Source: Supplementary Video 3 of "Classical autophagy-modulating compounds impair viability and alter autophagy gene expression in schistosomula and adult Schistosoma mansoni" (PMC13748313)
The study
The authors expose juvenile (schistosomula) and adult S. mansoni, BH strain, in vitro to compounds that induce or inhibit autophagy in other organisms, and assess viability, appearance, movement and autophagy gene expression.

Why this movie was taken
It is the rapamycin example (25 µM, 120 h) in a set that also has medium, DMSO, other-compound and auranofin recordings. Rapamycin is a classical autophagy inducer. Schistosomula were made by mechanically transforming cercariae, cultured for 3 days, then incubated with drug in supplemented M169 medium, about 100 per well of a 96-well plate. Single panel, light microscopy on an inverted microscope at 10× magnification, colour camera; no fluorescent marker is described. It is a short recording made at 120 h, not a time-lapse of the incubation. Frame interval and duration are not stated, no clock or scale bar is visible, and many of the 115 frames are repeats.

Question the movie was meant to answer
What do schistosomula look like, and how do they move, if at all, after this treatment?

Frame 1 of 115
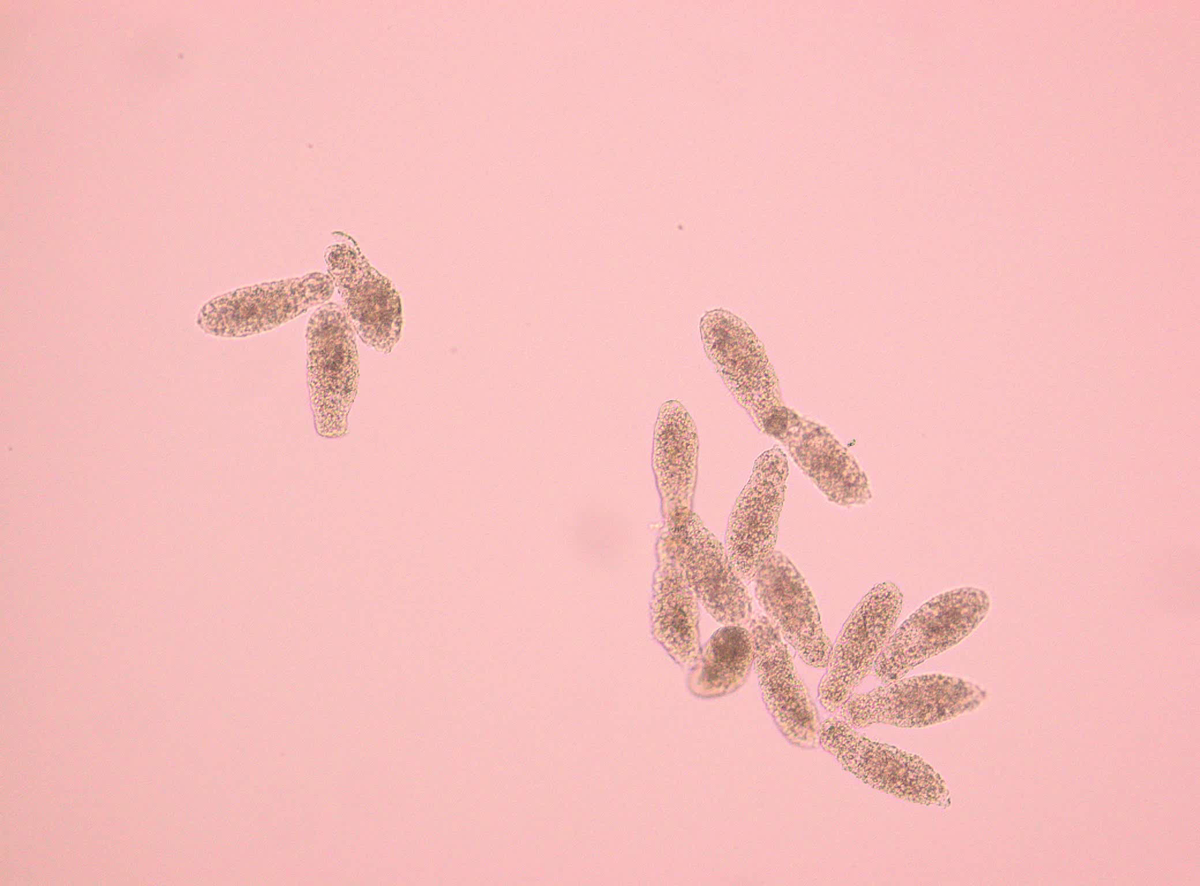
These are schistosomula, the juvenile form of *S. mansoni*, about eight days after the cercariae were transformed. Each is bounded by a syncytial tegument, a continuous cytoplasmic layer that takes up nutrients and shields the worm. Beneath it, circular and longitudinal muscles normally work against the deformable body so that the worm lengthens, shortens and bends, while the suckers help it grip. Rapamycin, bound to FKBP12, inhibits TORC1 in other eukaryotes, which slows growth and releases the brake on autophagy, the delivery of cytoplasm to lysosomes. The test is whether 120 h of exposure leaves body structure and muscle activity intact.

About sixteen worms lie in two loose groups, many touching end to end or side by side. Most keep an elongated, club-like body with a continuous margin, so gross lysis has not occurred. One is folded or contracted and looks denser, and a few have ragged margins or ends, possibly local tegument damage. Coarse granules fill nearly every body and obscure the internal organs. Granularity is commonly scored as a sign of stress in schistosomula, but unlabelled contrast cannot separate autophagic vacuoles from lipid, gut contents or degenerating tissue, and no control is shown here. Intact shape does not prove viability, and a single frame cannot show movement.

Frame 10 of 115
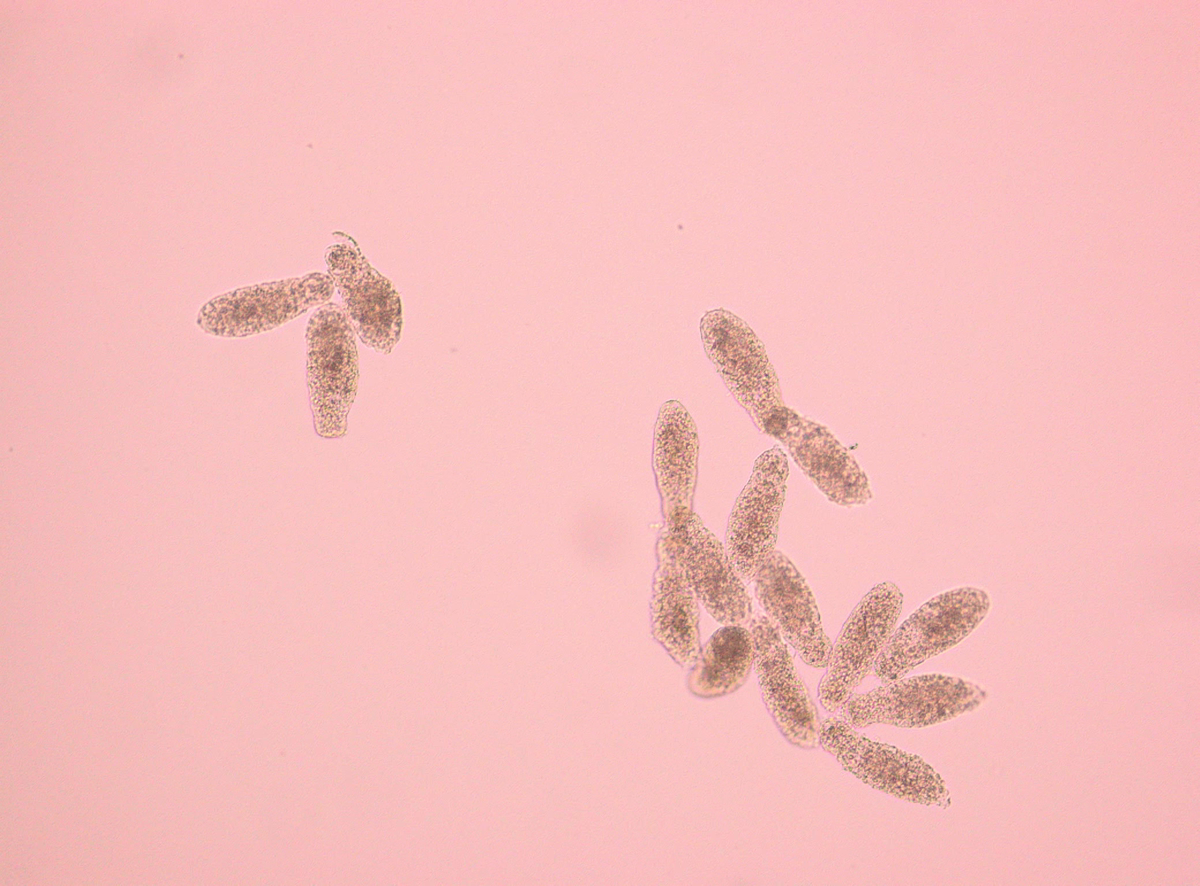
The schistosomula show no resolvable muscle activity over this stretch. No worm lengthens, shortens or bends, and each contact between neighbours stays in place. The folded, dense worm also holds its pose, so that shape was not one phase of a visible contraction cycle here. It could reflect sustained muscle contraction, or a body that has stopped moving altogether.

Healthy schistosomula in culture usually flex and stretch repeatedly, so stillness in all sixteen at once would fit suppressed motility. The cause could be failing muscle or nerve control, depleted energy reserves, or death; TORC1 inhibition or excessive autophagy might lie upstream, but nothing here tests that. With repeated frames and no known interval, the real time covered may be too short to catch slow movements, so this is not yet evidence of paralysis. Body margins and granularity are also unchanged, with no sign of ongoing tegument breakdown on this timescale.

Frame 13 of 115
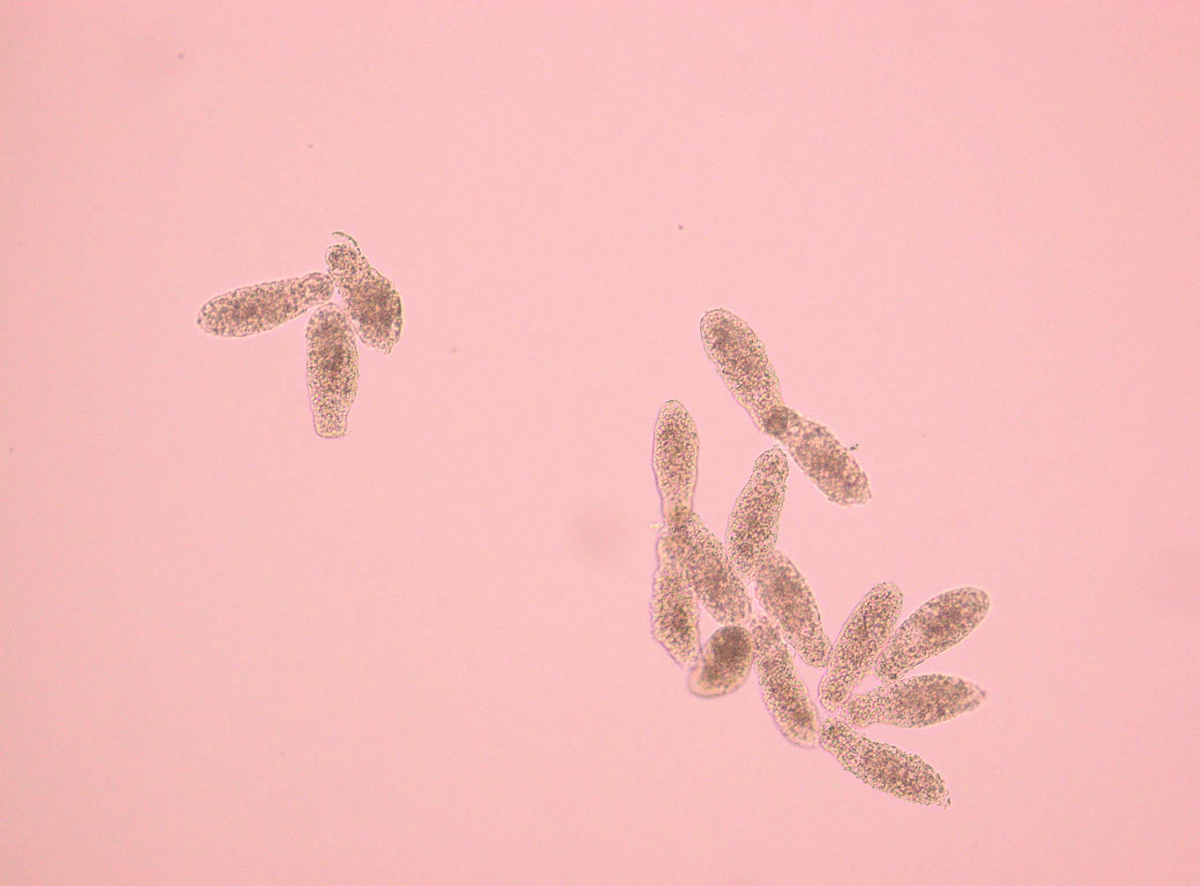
The schistosomula remain still: no worm in either group lengthens, bends or shifts against its neighbours, and the three-worm group keeps the same contacts, tapered ends and internal dark patches. The granules inside also keep their arrangement. That is a slightly stricter test than the outline, because contraction of the body-wall muscle or gut would be expected to push the contents around even if the worm stayed in place.

This adds only three frames, some possibly repeats, so it extends the earlier observation without settling its cause. Quiescent but living worms, worms whose muscles or nerves have failed, and dead worms that have kept their shape would all look alike here. The tegument margins neither bleb nor rupture further, so whatever produced the ragged ends is not visibly advancing over this interval.

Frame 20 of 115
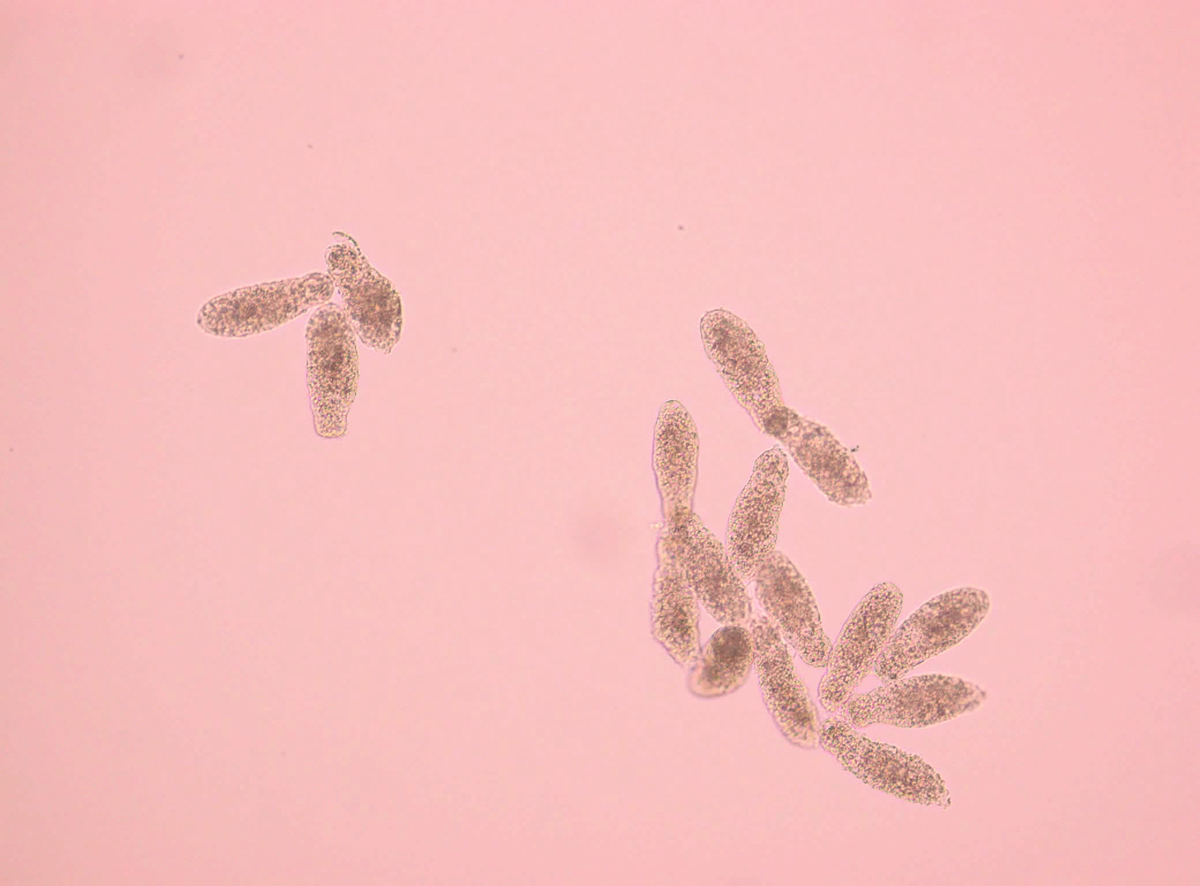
The schistosomula again show no muscle activity: all sixteen hold their length, curvature and contacts, and neither the tapered ends nor the dense, folded worm changes shape. The granules also keep their pattern within each body, so there is no sign of internal churning from the gut or body wall. This adds to the case for suppressed motility but does not tell paralysis from death or a quiet spell.

The worms hardly drift passively either, by well under a hundredth of a body length, so they have probably settled on the well floor, and some may be stuck to one another. Many of the contacts are at body ends, which could be sucker grip, sticky tegument or chance settling. A grip set up earlier need not mean that the muscles are working now. No margin swells, blebs or leaks contents, so any tegument damage is not visibly progressing over this short, untimed stretch.

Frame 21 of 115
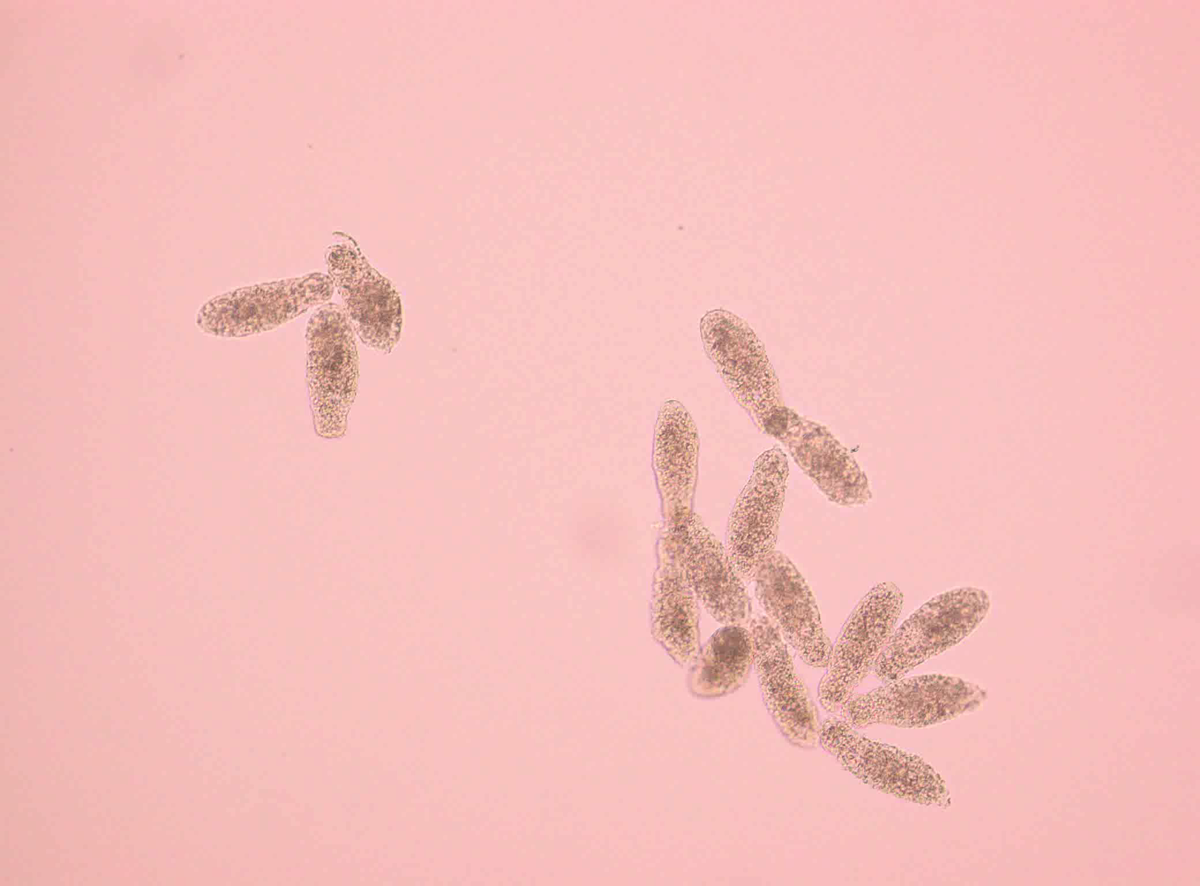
The schistosomula did not visibly change over this single-frame step: every worm keeps its length, curvature and contacts, including the pair joined end to end beside the larger group. The faint new mottling in the medium is compression texture, so it should not be read as worms releasing granules or tegument fragments. One frame is too brief to add much to the case for suppressed motility, and it cannot separate paralysis from death or rest.

The dark spot where that pair meets stays fixed and is probably just two body ends lying over each other, doubling the light path, rather than a local contraction or a patch of dying tissue. A similar effect may explain part of the density of the folded worm, so darkness alone is a weak guide to tissue damage here.

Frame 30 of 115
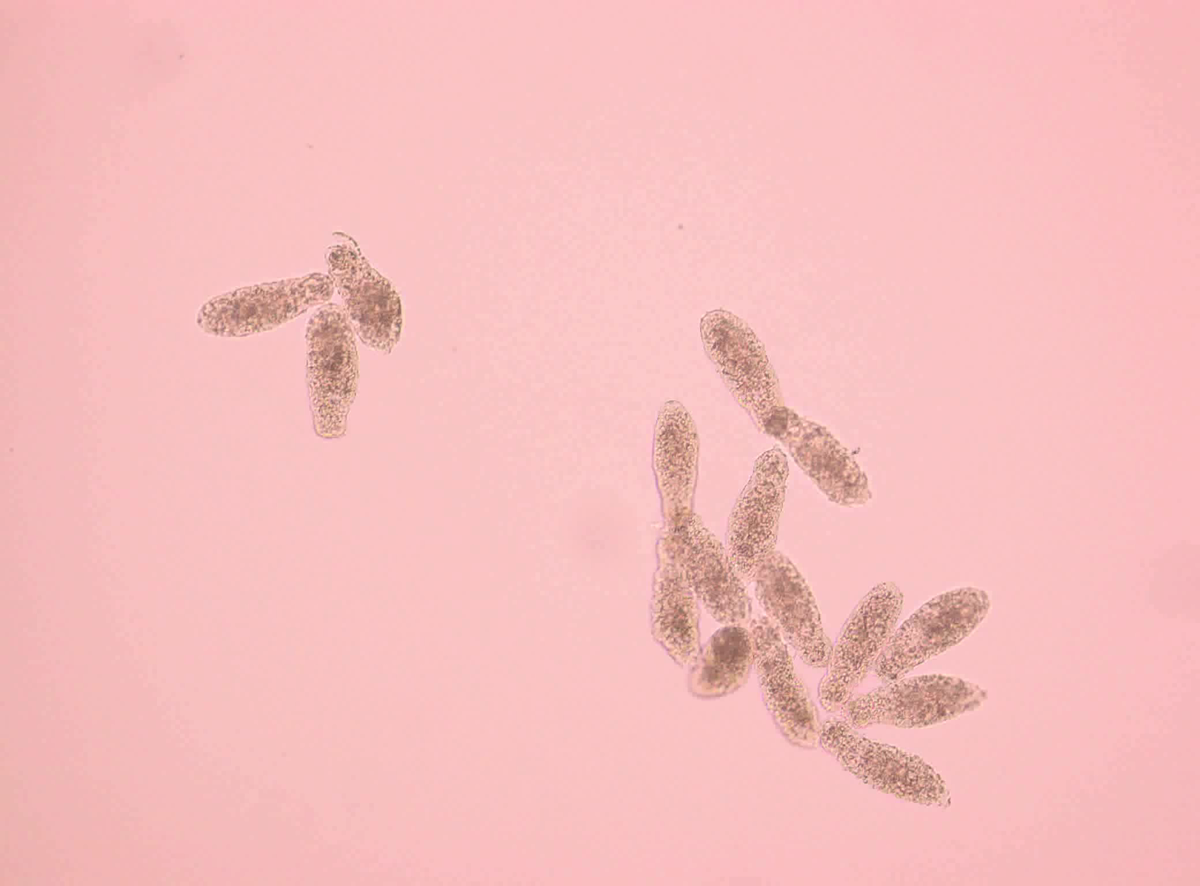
The schistosomula still show no muscle activity. All sixteen keep their length, curvature and contacts, and in the fan of four beside the larger group neither the rounded nor the ragged ends extend, retract or probe. Because the ends of a schistosomulum are normally its most mobile parts, their stillness modestly strengthens the case for suppressed motility. Granules hold their pattern too, so there is no visible gut peristalsis. Smaller activity, such as the beating of flame-cell cilia in the excretory system, could not be resolved at this magnification, so residual life is not excluded.

The mottling in the medium has faded while the worms are unchanged, which supports the earlier reading that it was compression rather than shed material. Body widths and margins also hold, so the worms are not visibly swelling or leaking, but a short, untimed interval cannot show whether the tegument still actively controls water and ions.

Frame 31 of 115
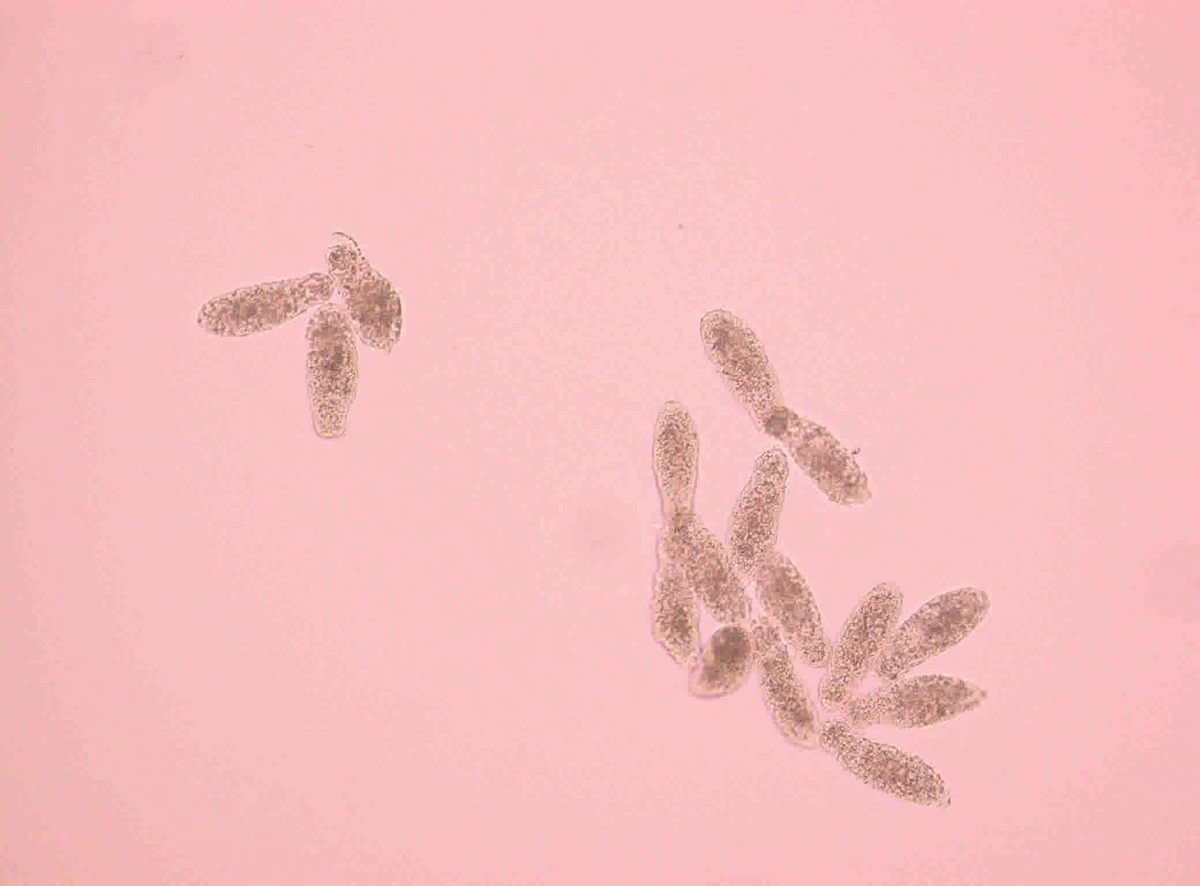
The schistosomula did not visibly change over this single-frame step: all sixteen keep their length, curvature and contacts, and neither worm of the end-to-end pair flexes where they meet or moves its free end. Suppressed motility remains the best description, with paralysis, death and a quiet spell still not separable.

The granules in several bodies look slightly coarser, but the medium turns blocky at the same moment, so this is compression and not vacuoles forming or gut contents moving. The unmoving body outlines are the sturdier evidence here that the body-wall muscles are not visibly contracting. The small dark tag beside the flank of one of the pair does not shift in this step, but since the first frame it has slid along the flank toward that worm's free end by about a twentieth of a worm length, while the flank kept its outline. It is therefore probably a loose particle drifting in the medium rather than a shred of attached tegument, and its slide shows that real time is passing while the worms stay still.

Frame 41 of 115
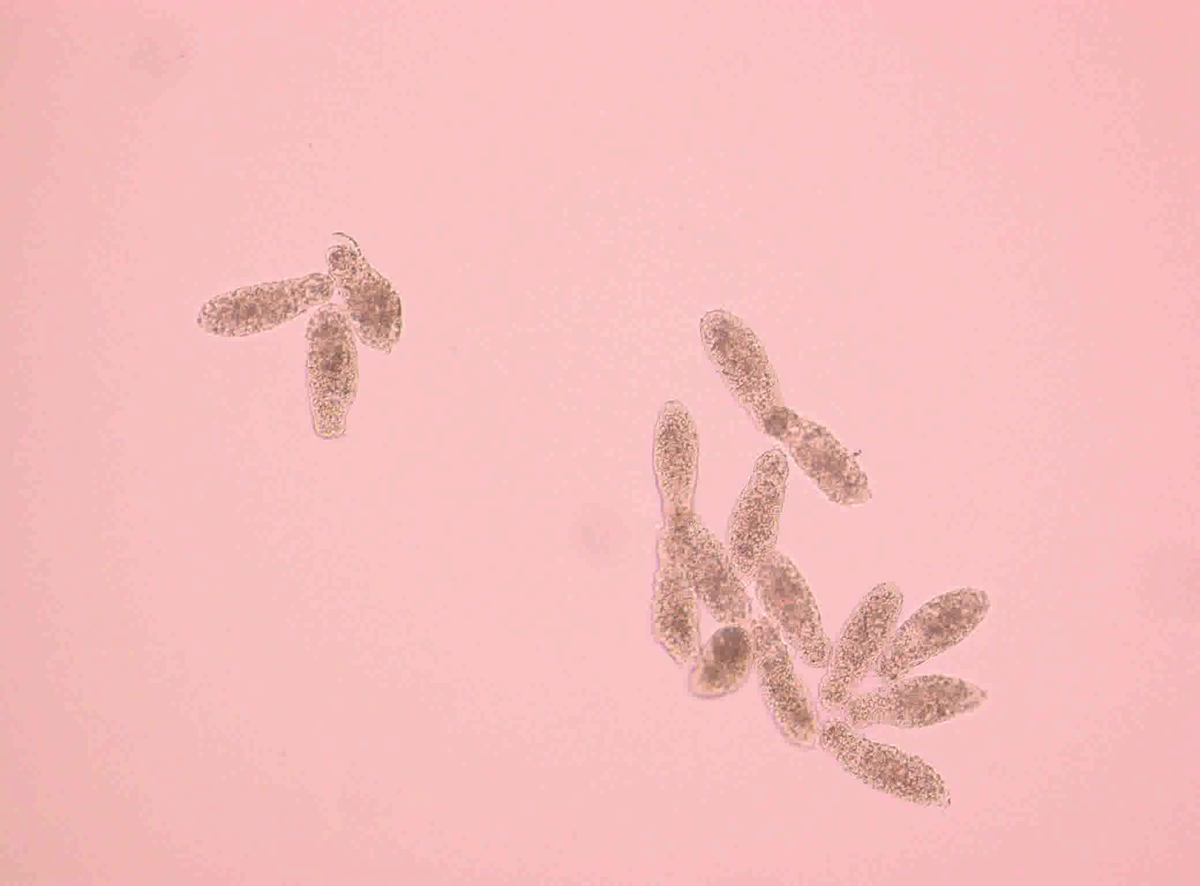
The schistosomula again show no visible contraction over these ten frames: all sixteen hold their length, curvature and contacts. In the chain of worms at the edge of the larger group, the narrowed end of the uppermost worm stays pressed against the two below and neither stretches nor pulls free. The three-worm group has turned by about half a degree as a single unit since the first frame, with its contacts and outlines unchanged; that fits passive drift of joined worms, not muscle work. Suppressed motility remains the best description, with the real time still unknown.

The posture they hold does not settle how the muscles stopped. Praziquantel drives calcium into schistosomes, and cultured lung-stage worms treated with it are contracted and immobile [PMC6375649]. Here all but the folded worm are elongated, but they are shorter than most worms in this study's medium and DMSO recordings and lie within the range those worms pass through as they stretch and shorten. Slack muscle, partly contracted muscle and death therefore all remain possible. The tegument outline remains continuous in most worms, and the ragged ends have not spread, so breakdown is not visibly advancing.

